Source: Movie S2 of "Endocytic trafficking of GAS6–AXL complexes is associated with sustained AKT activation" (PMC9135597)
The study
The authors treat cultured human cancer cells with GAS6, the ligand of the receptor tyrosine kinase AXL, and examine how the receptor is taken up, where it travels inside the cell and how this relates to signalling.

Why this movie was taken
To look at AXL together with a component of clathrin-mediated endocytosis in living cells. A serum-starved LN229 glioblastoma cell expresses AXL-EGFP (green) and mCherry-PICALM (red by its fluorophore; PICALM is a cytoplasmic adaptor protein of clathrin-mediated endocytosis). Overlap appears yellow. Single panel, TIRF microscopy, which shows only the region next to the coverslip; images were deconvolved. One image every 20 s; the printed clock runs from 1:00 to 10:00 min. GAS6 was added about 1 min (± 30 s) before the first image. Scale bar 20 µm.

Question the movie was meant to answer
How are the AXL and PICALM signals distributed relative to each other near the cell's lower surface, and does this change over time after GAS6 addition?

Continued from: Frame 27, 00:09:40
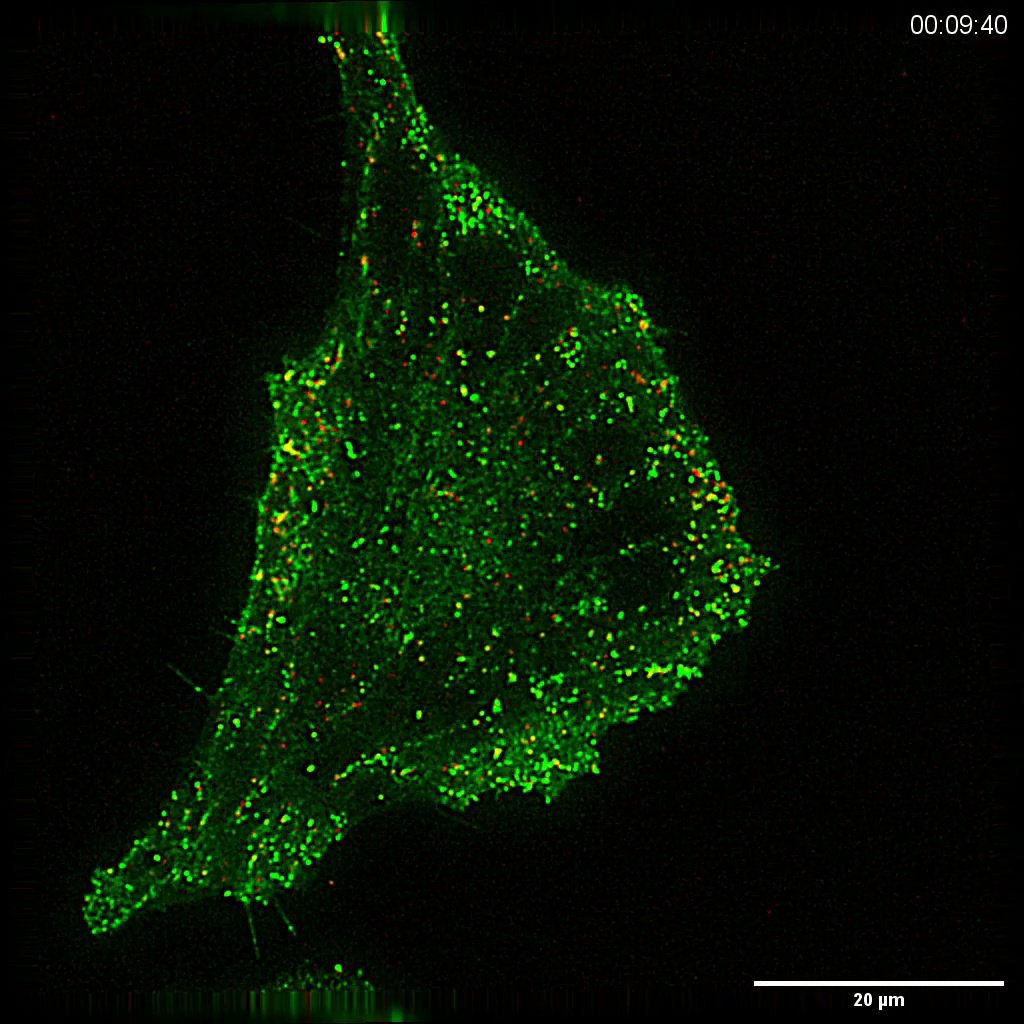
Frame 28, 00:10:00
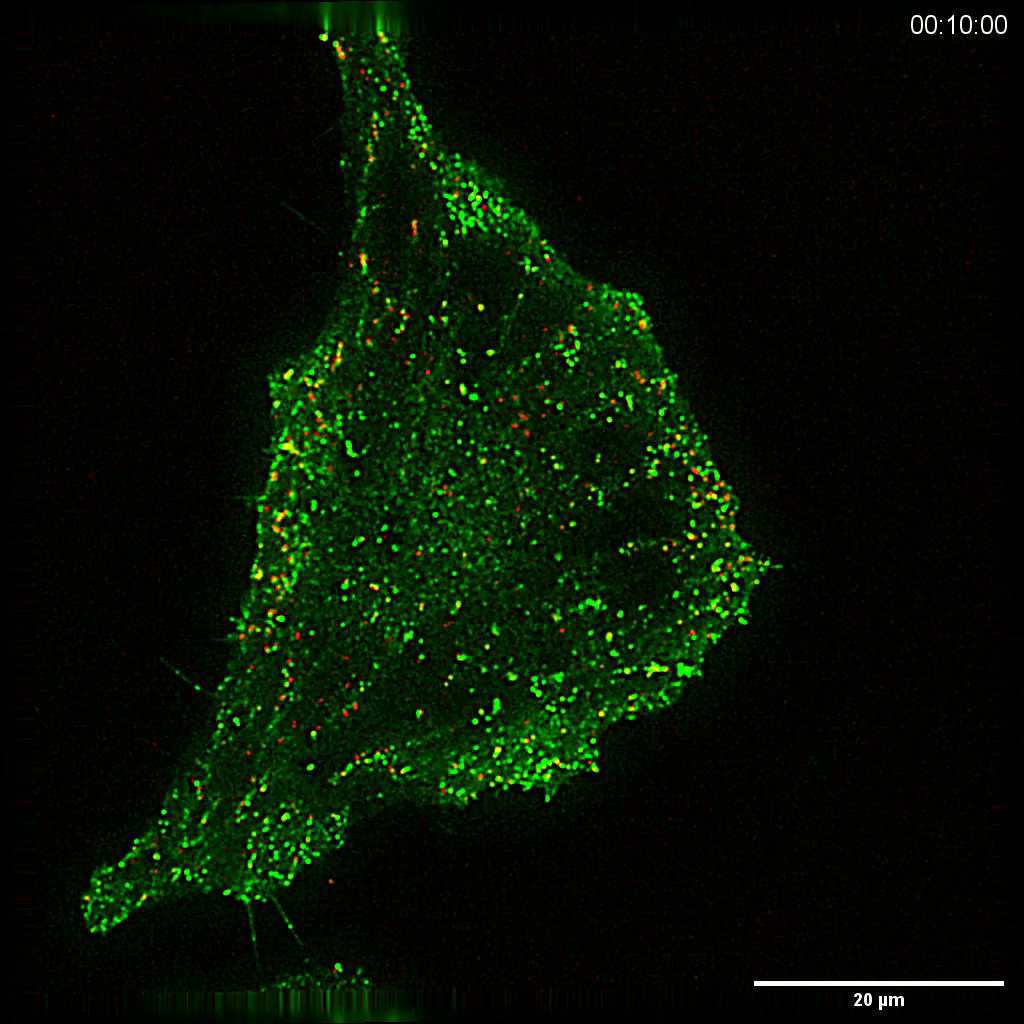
PICALM is still being recruited to and lost from the cell base within 20 s, while most AXL clusters stay where they were. PICALM spots brighten beneath the cell centre, including a small, longer-standing group above the middle with little AXL, so the weaker signal at 9:40 was at least partly focus or turnover rather than steady bleaching. The two central clusters that had become mixed are mostly AXL again. Along the concave lower edge, several PICALM spots now sit beside or partly on the persistent AXL row. This fits pits assembling next to AXL-rich membrane as well as adaptor joining the clusters themselves. The elongated cluster inside the straighter side remains PICALM-poor.

Thin spikes beside the lower process and on the straighter side reach slightly further while the edge holds, again suggesting filopodial growth or settling.

From 1:00 to 10:00, AXL comes to occupy more and more PICALM sites: the share of PICALM spots with an AXL punctum rises from about 17% to 59% beneath the centre and from 43% to 70% near the margins. Receptor entering pits, and pits forming at AXL clusters, could both contribute. Yet only about 28% of AXL puncta carry PICALM at either time. The PICALM-poor majority is compatible with clathrin-independent uptake, but the movie does not show that these puncta are internalized.

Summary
AXL is a receptor tyrosine kinase that GAS6 activates and sends into the cell. Clathrin-coated pits, marked by PICALM, are one possible entry route. At 1:00, about a minute after GAS6, AXL is diffuse in the ventral membrane and concentrated in marginal puncta, while PICALM marks many spots beneath the cell, most with little AXL. PICALM sites turn over between images throughout, as expected if pits assemble and disassemble. AXL shifts from diffuse to punctate: its puncta under the cell centre rise from about 120 at 1:00 to 250 at 5:40 and 300 at 10:00, many staying in place for minutes. As they multiply, a growing share of PICALM sites carries AXL. PICALM comes and goes at some lasting AXL clusters. Two PICALM-poor AXL rings occupy the same site in turn, one from 1:00 to about 3:20, the other from 6:00 to about 7:40. The edge spreads in patches until about 4:20, then mostly trades local losses for gains, while thin spikes lengthen and shorten. Without an unstimulated baseline, none of this can be credited to GAS6.

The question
The movie answers in large part. At first AXL and PICALM overlap mainly near the margins, where 43% of PICALM spots carry an AXL punctum against 17% under the centre (1:00). Over time the overlap rises steadily, to about 45% under the centre at 5:40 and to 59% there and 70% near the margins at 10:00; displaced positions give only 4–18%. The companion cell with labelled clathrin light chain shows a similar central rise, from 7% to 37%. The reverse measure does not change: about 28% of AXL puncta carry PICALM throughout, because PICALM-poor puncta multiply too. PICALM spots become somewhat fewer and dimmer. A bound speck beside the cell does not fade, so bleaching alone is unlikely, but focus and a loss of pits remain possible. Neighbouring structures can look merged at this resolution. One PICALM cell, 20 s sampling and no pre-GAS6 images prevent a firm conclusion about GAS6 or about internalization through pits.

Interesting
First, AXL puncta accumulate in a patch beside the base of the upper process, from about 25 until 4:40 to about 40 by 7:00, then little changed and mostly PICALM-poor. It could be a site of receptor clustering or endosome docking. The accumulation is clear; its nature is unknown. Surface-selective AXL labelling with acid wash, plus EEA1 or Rab5 markers, would separate these.

Second, stationary AXL clusters may recruit PICALM repeatedly. Two central ones carry it early, lose it, and regain it by 9:20. Among long-lived AXL clusters that newly appear inside the cell, PICALM is at chance level as they form, then present at about a quarter 40–80 s later. Receptor clusters may nucleate or capture pits. Confidence is low to moderate, because the sample is small and adjacent pits would look the same. Two-colour TIRF at 1–2 s with clathrin and dynamin, comparing kinase-dead AXL, would test the order.

Third, AXL rings 1.3–1.5 µm across lack clear PICALM, and each gives way to small puncta at one site. They may be one macropinosome moving in and out of the TIRF layer, or successive ones breaking up; folds remain possible, so confidence is low. In other cells AXL-mediated virus entry uses macropinocytosis sensitive to the inhibitor EIPA [PMC12455926]. Fluid-phase dextran, volumetric imaging and EIPA would help.

